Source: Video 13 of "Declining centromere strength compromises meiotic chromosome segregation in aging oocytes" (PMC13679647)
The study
The authors examine centromere proteins and spindle organisation in mouse oocytes from young and older females, and test by protein degradation and re-expression what the centromere proteins CENP-A, CENP-B and CENP-C do in meiosis.

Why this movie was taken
It is one of four conditions in CENP-B knockout oocytes. The oocyte was injected while arrested in prophase I with TRIM21 mRNA and an antibody against CENP-A, so that CENP-A is degraded (TRIM-Away), plus mRNA for mNeonGreen alone, the control for mNeonGreen-CENP-C. It was then released from arrest. Single panel: chromosomes (H2B-mScarlet) in magenta; the mNeonGreen is not shown as a separate colour. Live confocal imaging at 37°C, z-stacks every 6 min; whether frames are projections is not stated for this movie. The caption says filming starts at germinal vesicle breakdown (GVBD); the printed clock runs from 0.0 to 13.9 h. Scale bar 10 µm.

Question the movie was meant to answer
How do chromosomes behave during the meiotic division when an oocyte without CENP-B also has its CENP-A degraded and receives no added CENP-C?

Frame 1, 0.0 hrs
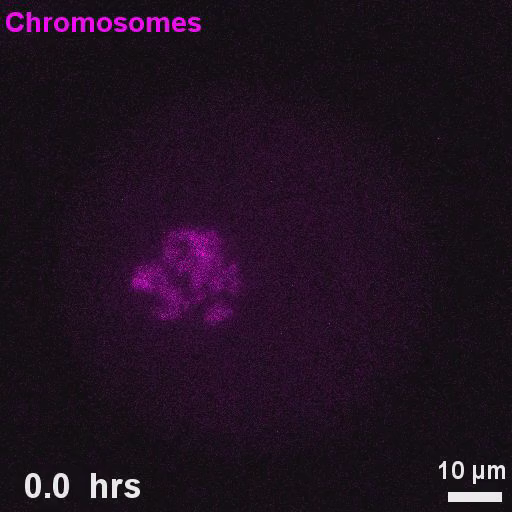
This is a mouse oocyte resuming meiosis I, its twenty bivalents (paired homologous chromosomes joined by crossovers) reported by H2B-mScarlet. Normally, once the germinal vesicle breaks down, microtubules assemble around the chromosomes without centrosomes, and kinetochores bind them so that bivalents align. Anaphase then sends one set of homologues into a small polar body, usually many hours later.

Kinetochores are built on centromeric chromatin: CENP-A nucleosomes recruit CENP-C, which links to the microtubule-binding outer layer, and in other work CENP-B, bound to satellite DNA, also helps hold CENP-C. This oocyte lacks CENP-B and has been set up to degrade CENP-A, with only mNeonGreen added back, so the movie tests whether chromosomes can still align and segregate when both supports are compromised. Neither the loss of CENP-A nor the level of endogenous CENP-C can be seen here.

The chromosomes are now condensing and still occupy a nucleus-sized territory: lumpy, partly joined chromatin masses spread across about 20 µm, off-centre in a cell roughly 70 µm wide, with no plate and no resolved bivalents. That fits the caption's GVBD, though the envelope is unlabelled. Such a arrangement is expected before a spindle organises them, so it shows no defect yet.

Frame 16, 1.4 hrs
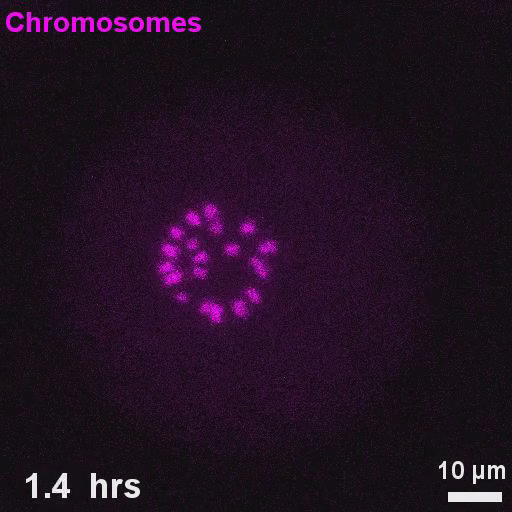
The oocyte has finished resolving its chromatin into separate bivalents and spread them around a clear centre, as expected of early prometaphase I. Condensin-driven compaction probably turned the joined masses into short, dense bodies. The chromosomes first drew together to about 15 µm by 0.4 h, perhaps as the nuclear envelope gave way, then individualised by about 0.7 h and moved apart. By 1.4 h nearly twenty bodies are distinguishable, consistent with homologues still paired as bivalents.

Most bivalents now lie around the rim of a territory about 22 µm across, with a few inside. In other mouse oocytes, growing microtubules push chromosomes onto the surface of a microtubule ball, largely through forces on their arms. The same is probably happening here, though the microtubules are unlabelled, and ring and hollow shell are hard to tell apart.

Because this step may need little kinetochore attachment, its success says little about centromere function; alignment will be the harder test.

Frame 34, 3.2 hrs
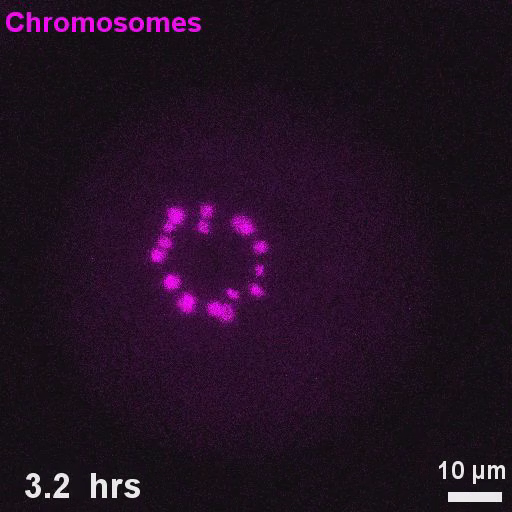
The bivalents have cleared the interior of their territory and gathered into a ring, probably the prometaphase belt seen roughly end-on. The last central chromosomes moved outward gradually, with one or two still inside until about 2.3 h and the centre essentially empty by 2.9 h. The ring stayed about 22 µm across, so chromosomes redistributed without spreading further.

This weakens the hollow-shell reading, as a projected shell should still show chromosomes over its centre, though a single optical section could not exclude one. The empty core is probably filled by the unlabelled spindle. Fewer separate bodies are resolved, about fifteen, several of them larger and brighter, as expected if bivalents overlap along the viewing axis.

In other mouse oocytes, chromosomes form such a belt largely through arm-directed forces, before most kinetochores attach stably. Belt formation may therefore survive weakened centromeres. No bivalents have moved inward to fill a plate, but at 3.2 h this is not yet clearly a delay.

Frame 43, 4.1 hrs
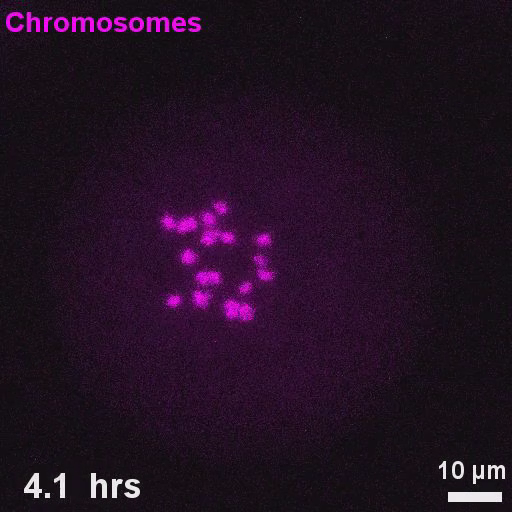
The bivalents are losing their prometaphase belt, and no ordered plate replaces it. The ring is nearly intact until 3.3 h. By 3.5 h its side nearest the cell edge buckles inward, and by 3.7 h bivalents lie at several depths, some displaced inward and others left outside. By 4.1 h about seventeen bodies are scattered over roughly 20 µm, around a clear core shrunken to about 10 µm. The count gives no sign that homologues have separated.

In other mouse oocytes the belt opens around this stage as the spindle becomes bipolar and elongates, and bivalents enter it while kinetochores gain attachments. That is probably starting here, with some bivalents moving along the spindle axis. A turning spindle could also contribute by showing a belt obliquely, but simple tilt would flatten the ring rather than break it irregularly.

Weak kinetochores might let bivalents stray once arm forces no longer suffice, but normal congression can also pass through such disorder, so persistence is the test.

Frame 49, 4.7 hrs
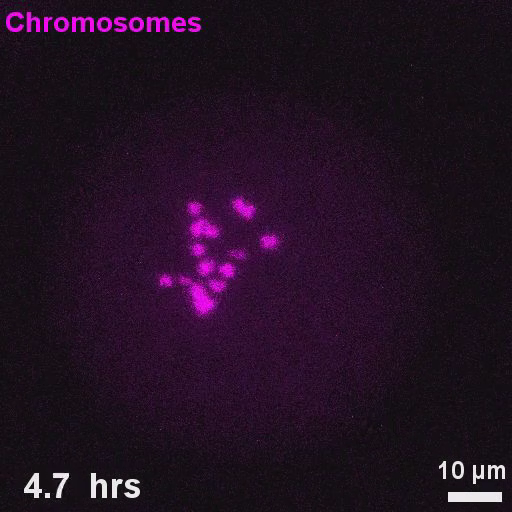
The bivalents draw into a plate-like band but cannot hold it, so alignment is still unstable. Between 4.3 and 4.4 h the open core disappears and most bivalents gather into a band about 12 µm wide and 20 µm long, with one left outside. From 4.6 h the band loosens, and by 4.7 h single bivalents lie well out on both sides, spanning about 21 µm, while several cluster at one end.

The long dimension barely changes, so bivalents are probably moving back and forth along a spindle axis that crosses the band. Such motion would fit kinetochores that gain and lose microtubules, or attach to only one pole. A turning spindle could also contribute, briefly showing the belt side-on, but would not easily explain the lone outliers.

In other mouse oocytes, bivalents also oscillate and correct attachments for hours. A control oocyte of the same study, lacking CENP-B but keeping CENP-A, had nevertheless drawn nearly all its bivalents into a band about 14 µm long by 4.3 h, so alignment here is already behind that one control. The bivalents do not sort into two sets, so anaphase has not begun.

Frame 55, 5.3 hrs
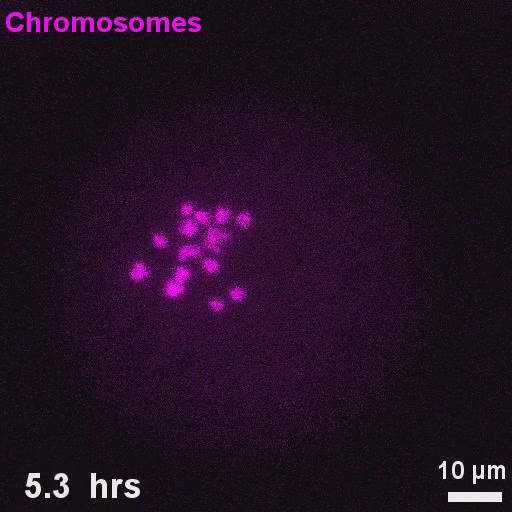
The bivalents still fail to hold a plate, and much of the set lying outside it keeps changing, which suggests unstable attachments. Outliers on the side toward the cell centre stay out until about 5.1 h and draw in only slightly by 5.3 h, while others leave. By 5.0 h a partial ring opens on the side nearest the cell edge, then breaks up. Between 5.1 and 5.2 h one or two bivalents there jump about 4-5 µm outward, and another leaves the opposite side, joined by a second by 5.3 h.

Such quick, opposite departures are hard to explain by a turning spindle alone. They probably reflect poleward pulling on bivalents attached to one pole, so some kinetochores may still grip microtubules, although pushing on chromosome arms could also contribute. About fifteen bodies are resolved, giving no sign of homologue separation.

Two control oocytes that lack CENP-B but keep CENP-A, one of them with added CENP-C, had packed their bivalents into compact groups by this time. The scatter here is therefore probably a defect, and degradation of CENP-A would explain it.

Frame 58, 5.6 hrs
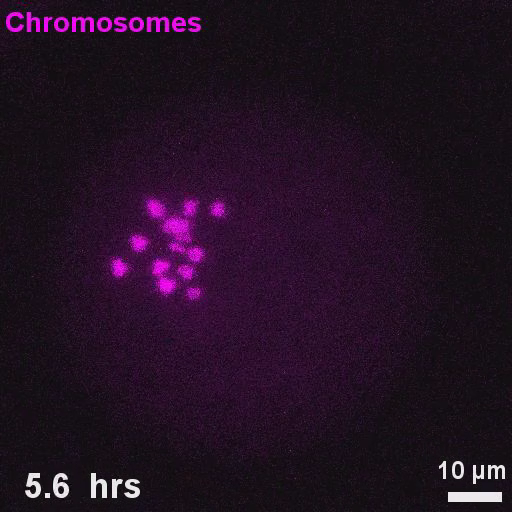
The bivalents remain unaligned, and the whole group moves about 4 µm toward the nearest cell edge, so the spindle carrying them is probably shifting. Its full span stays near 20 µm while the cell outline holds still. This could be the start of the actin-driven migration toward the cortex seen in other mouse oocytes, but 18 minutes cannot separate that from drift or rotation.

Within that shift, bivalents still move independently. The two outliers toward the cell centre draw together by 5.4 h; one has moved back toward the main group by 5.5 h, and the other appears to follow by 5.6 h, covering more ground than the group itself. This suggests at least some bivalents can still be brought back, by kinetochore attachments or arm-directed pushing. Yet the edge-side outliers never join the central band, and one moves farther out.

Only about twelve bodies are resolved, probably because bivalents overlap or lie out of focus. They show no sorting into two sets.

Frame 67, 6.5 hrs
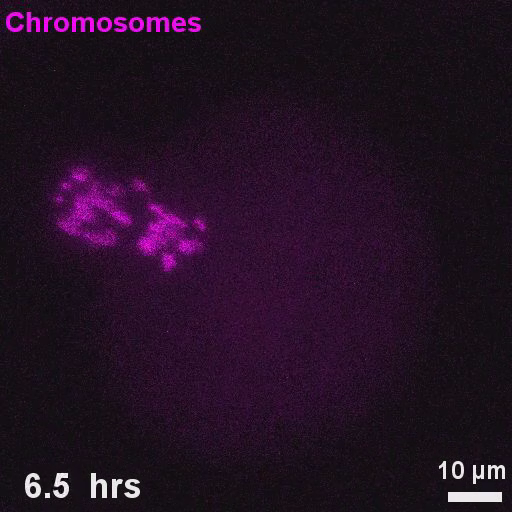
The oocyte has entered anaphase I without completing alignment. From 5.9 to 6.3 h most bivalents compact into a denser, plate-like band, and the outliers fall from about seven to about five, still on both sides. One near the cortex and one toward the cell centre stay out from 5.6 h, so some misalignment is persistent. The whole group also moves about 4 µm farther toward the cortex, roughly 10 µm since 5.0 h, inside an unmoving cell outline, which supports spindle migration over drift.

At 6.4 h the band abruptly widens, and by 6.5 h the chromosomes form two groups about 15 µm apart, probably separated homologues. One lies inside the oocyte, the other in a protrusion beyond its main outline, probably the forming polar body; closure cannot be seen.

This fast split suggests that separase cut arm cohesin while the spindle checkpoint tolerated the outliers. Mouse oocytes respond weakly to a few misaligned chromosomes (PMC3898714), but weakened kinetochores might signal even less: a control lacking only CENP-B kept its plate until about 8.7 h, though single oocytes cannot establish timing. Two opposed sets imply a bipolar spindle, which in mouse meiosis I depends on kinetochores (PMC7253481), so some kinetochore function probably remains. Both groups are ragged, with elongated pieces and one body near the gap, suggesting uneven movement; missegregation cannot be counted.

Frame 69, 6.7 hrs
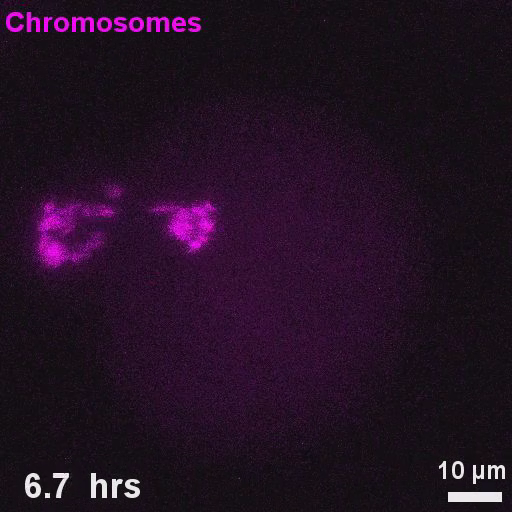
The oocyte is driving its two chromosome sets farther apart, as expected of continuing anaphase I. Their main masses separate from about 15 to 25 µm in roughly 12 minutes, with the outer set moving farther into the protrusion and the inner set moving deeper into the oocyte. Spindle elongation probably supplies much of this movement, so it does not by itself show that every kinetochore is working.

The oocyte set gathers most of its outlying chromosomes into a compact mass about 8 µm wide, while the polar body set stays open, with two arms trailing back toward the oocyte. Mouse centromeres sit at chromosome ends, so such trails would fit arms dragged behind leading centromeres, suggesting some remaining kinetochore pull. The facing threads could instead be late-separating partners whose arms were still entangled, but no continuous bridge is visible across the roughly 6 µm gap.

The body near the gap still lags, now on the polar body side, strengthening the case for uneven segregation.

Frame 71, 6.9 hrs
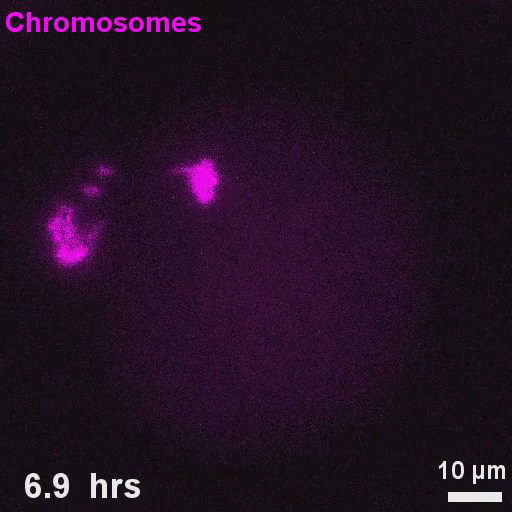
The oocyte is in late anaphase I, with its chromosome sets nearly as far apart as they will get for now: the main masses part only from about 25 to 27 µm. The oocyte's set swings about 8 µm sideways while the polar body set stays near the cortex. The spindle has probably pivoted, which no alignment defect is needed to explain. The oocyte set also packs into a mass about 5 by 8 µm, as expected when chromosomes gather at a pole, with one thin, shortening trail.

The polar body set closes up less well. Two bodies now lie apart from it toward the gap. The farther one drops from about 12 to 14 µm behind the main mass, so it is losing ground; the nearer one lies about 10 µm behind. The nearer one emerges from one of the trailing arms, so that arm was partly a separate laggard, not only arms dragged behind a leading centromere.

The gap widens to about 11 µm with no bridge, which argues against lasting entanglement. Weak or incorrect attachment is the likelier cause of the lagging.

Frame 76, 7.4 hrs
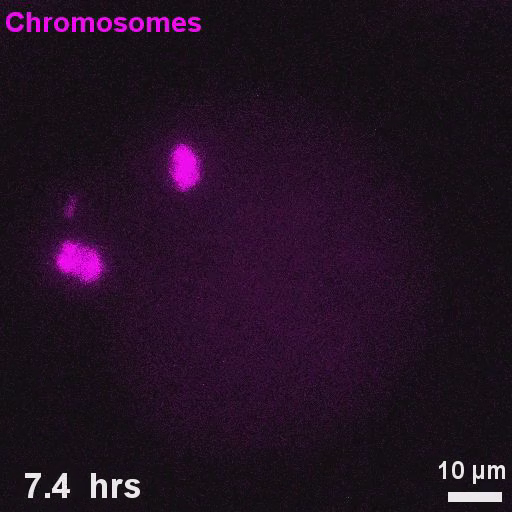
The oocyte is finishing anaphase I: its sets have stopped separating, at about 26 µm, and are packing into compact masses, probably as chromosome arms catch up with their centromeres at the poles. The oocyte set draws in its trail by about 7.1 h and becomes a smooth oval, about 5 by 9 µm. The ragged polar body set contracts more slowly into a two-lobed mass.

The laggards now begin to catch up, one much sooner than the other. The nearer one merges with the polar body set by 7.3 h. The farther one, still about 15 µm from that mass at 7.1 h, closes to about 10 µm by 7.4 h and stretches along its path, but has not rejoined. Poleward pulling on a weakly attached kinetochore would fit, although flow or furrow constriction could also carry it. Such late rescue suggests delayed rather than absent movement, but cannot show whether either chromosome joins the correct set.

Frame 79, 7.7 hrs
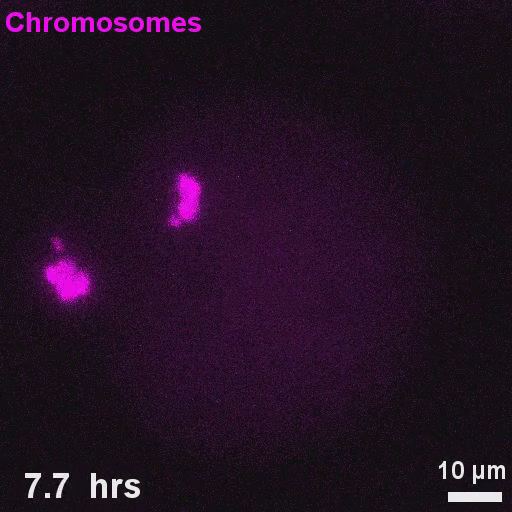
The oocyte has stopped pulling its two chromosome sets apart and is probably passing from anaphase I toward meiosis II. The sets stay 26-27 µm apart while both shift 4-6 µm in roughly the same direction, so the cell or the remaining spindle is probably turning.

The oocyte set changes from a smooth oval into a narrower, angular body about 4 by 9 µm. A corner swells at 7.6 h, and by 7.7 h a small piece juts from it toward the polar body set. This could be a loosely held chromosome, or one revealed as the mass turns. The polar body set also becomes more lobed. Neither set looks decondensed; mouse oocytes normally enter meiosis II without rebuilding an interphase nucleus.

The last laggard closes from about 10 to 7 µm from the polar body set's centre, slowing after 7.5 h, and remains distinct. Its continued approach still fits weak poleward pulling or passive carriage.

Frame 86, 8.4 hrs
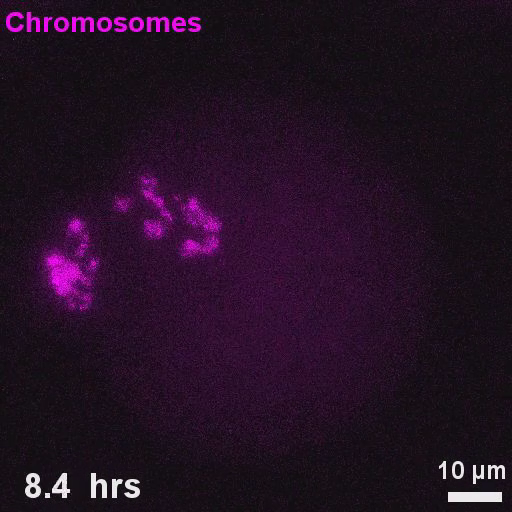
The oocyte is breaking up its compact chromosome set, probably as Cdk1 activity rises again and a meiosis II spindle starts to assemble. The piece that jutted out at 7.7 h is separate by 7.8 h, so it was a loosely held chromosome and not just one revealed by turning. The set then becomes a broken chain by 7.9 h and several clusters by 8.1 h. By 8.4 h chromosomes scatter over about 20 by 12 µm, with a curved group deeper in the oocyte, others nearer the cortex and no plate.

Loosening at this point is not itself a defect: a control oocyte lacking CENP-B but keeping CENP-A also loosens its set, about 1.3 h after anaphase began, much the same delay as here. That control set stays more closely packed, however, so the wide scatter may already reflect weak kinetochores; realignment is the stronger test. The thin, small bodies could be single chromatids, but overlap prevents that call.

The polar body set loosens more slowly around a dense core, perhaps under a similar cell-cycle cue. The last laggard can no longer be identified securely among its outlying pieces.

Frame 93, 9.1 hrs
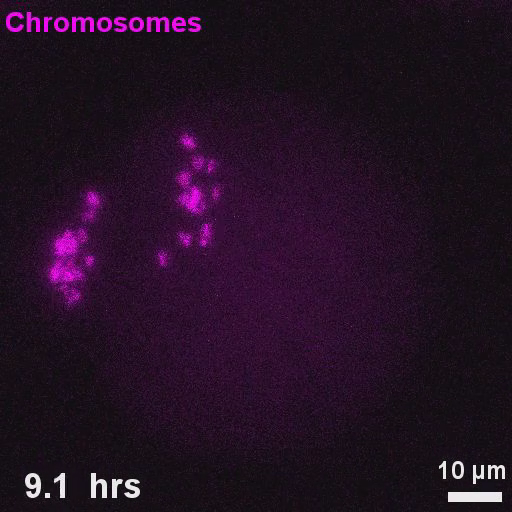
The oocyte is bringing its scattered chromosomes back into one elongated array, probably as the meiosis II spindle organises, but it has not formed a compact plate. At 8.5 h the chromosomes form a loose group near the cortex and a denser one deeper inside, about 13 µm apart. These close in, link as a chain by 8.9 h, and spread by 9.1 h into a column about 23 µm long and 6-8 µm wide. A control oocyte lacking CENP-B but keeping CENP-A had regained a compact plate about 2 h after anaphase began; this oocyte, at 2.7 h, has not.

Because the bodies separated into two groups and then rejoined, this was reorganisation rather than another anaphase. The column could be an untidy plate seen edge-on or chromosomes strung along the spindle; its length favours the second, but the spindle is unlabelled. One body sits about 5 µm off the end nearer the polar body from 9.0 h, possibly poorly attached. About ten bodies are resolved, too few to tell dyads from single chromatids.

The polar body set also loosens, its dense core becoming two main clumps with several outliers, so it too remains condensed and unaligned.

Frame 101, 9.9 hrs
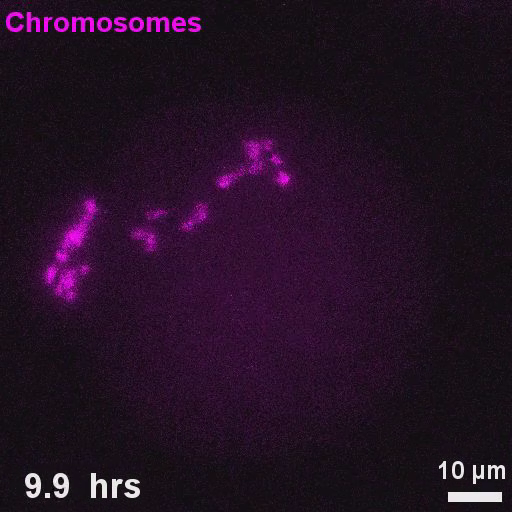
The oocyte's chromosomes have failed to form a meiosis II plate and are instead spreading into an open string, which weakens my 9.1 h alternative of an untidy plate seen edge-on. The array swings toward an oblique angle and keeps a span of about 22-23 µm until 9.5 h, then lengthens to roughly 30 µm by 9.9 h. A denser group gathers at the end away from the polar body and a smaller one at the near end, with a few chromosomes between.

Chromosomes are probably strung along a lengthening or poorly organised spindle, drawn toward different poles without balanced attachment. Weak kinetochores would fit, though turning could expose more of the array's true length. Gradual spreading from an unaligned state argues against a normal anaphase II, which mouse eggs usually withhold until fertilisation, but early loss of sister cohesion is not excluded. Thin, stretched bodies suggest pulling, yet dyads and chromatids remain indistinguishable.

The polar body set changes little, its outlier and core joining into a strip.

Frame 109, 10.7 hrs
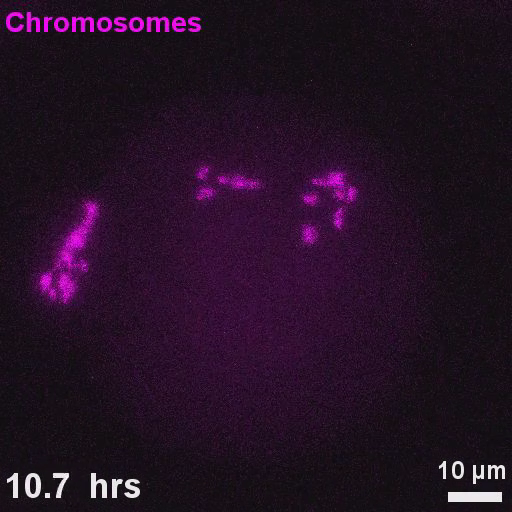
The oocyte's chromosomes are sorting into two unequal groups instead of gathering into a meiosis II plate. The intermediate pieces thin out: one joins the smaller group nearer the polar body by about 10.1 h, while the trailing ones draw in toward the larger, farther group. The gap between the groups widens from about 3 µm at 9.9 h to 9 µm at 10.6 h. Overall span stays near 28-30 µm, so the spreading seen by 9.9 h has stalled while chromosomes probably gather toward the ends of a long or disorganised spindle.

The array also turns by about 40° and moves roughly 12 µm away from the nearly stationary polar body set, so the unlabelled spindle is probably moving as a unit.

Both groups remain loose, and their bodies keep rearranging, with roughly four visible in one and six or seven in the other. Such gradual, uneven sorting fits attachment to single poles better than a synchronous anaphase II. The resolved count does not clearly rise, but overlap still prevents ruling out early sister separation.

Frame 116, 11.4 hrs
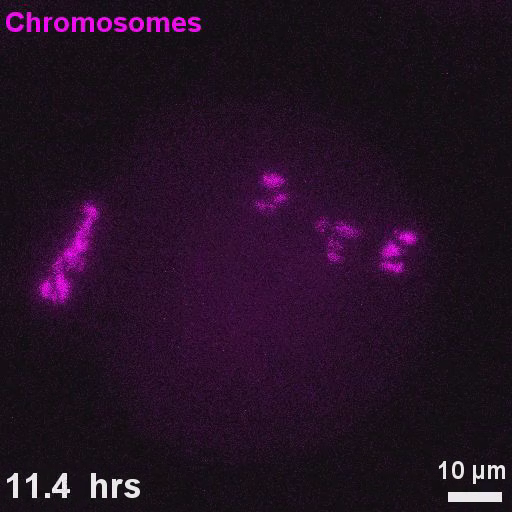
The oocyte's two chromosome groups do not last: chromosomes remain mobile along the array and still form no meiosis II plate. Two groups persist until 10.9 h, but by 11.1 h bodies occupy the gap, and by 11.3 h the chromosomes form a loose chain. By 11.4 h this has become three clusters of roughly three or four bodies each. Such reversal argues further against anaphase II and fits attachments that are repeatedly made and lost, although turning in depth could reshuffle apparent positions.

The array keeps its span near 26-28 µm while tilting further, and it moves about 10 µm away from the polar body set, bringing its leading end up to the opposite cortex. A long, poorly anchored spindle is probably drifting or being carried by cytoplasmic flow; in other mouse eggs, actin normally holds the second spindle near the polar body.

The polar body set barely moves, so whole-cell drift is unlikely. Only about ten oocyte bodies are resolved, leaving sister cohesion uncertain.

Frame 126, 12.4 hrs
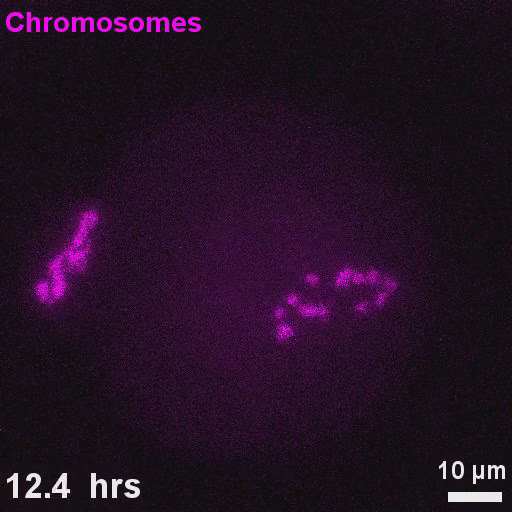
The oocyte is drawing its meiosis II chromosomes back together, but into an open loop and not a plate. The middle cluster disperses first, a few of its bodies probably joining the end nearer the polar body and more joining the group near the opposite cortex, so by 11.9 h there are again two unequal groups. The array still spans about 32 µm then, but shrinks to about 20 µm by 12.2 h as the groups close in. By 12.4 h they form a single loop about 24 µm long with a largely clear centre, lying deeper in the oocyte.

This second regrouping makes a completed anaphase II still less likely. The spindle has probably shortened or reorganised, perhaps with chromosomes pushed to its surface, though tilting in depth could also foreshorten the array. Weak kinetochores could explain why closeness does not become alignment.

About a dozen bodies are resolved, probably through better spreading, so sister cohesion stays uncertain. The polar body set hardly changes.

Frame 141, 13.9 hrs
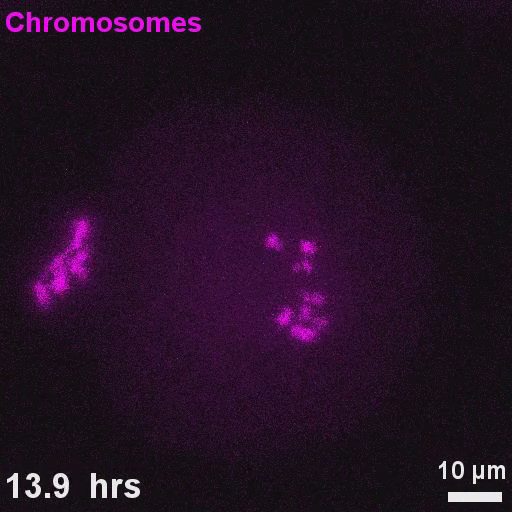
The oocyte ends the recording with its meiosis II chromosomes still unaligned, more than five hours after they dispersed. The loop closes into a loose cluster about 18 µm long by 12.7 h, then reopens and turns into a column about 23 µm long by 13.1 h. From 13.2 to 13.5 h the chromosomes form three clusters; the middle one then breaks up, and by 13.9 h a few bodies face a larger, loosened group, the whole spanning about 20 µm.

The array also shifts roughly 5 µm back toward the cell centre, so the spindle is probably still poorly anchored. Repeated gathering and splitting suggests motion persists without stable two-sided attachment, which fits weakened kinetochores, although a disorganised spindle could contribute. About ten bodies are resolved, leaving sister cohesion undetermined.

The polar body set barely changes. This oocyte thus divided once despite misaligned chromosomes but never formed a second plate. A control oocyte lacking CENP-B but keeping CENP-A held a compact plate beside its polar body to the end of filming, so losing CENP-B alone need not cause this failure.

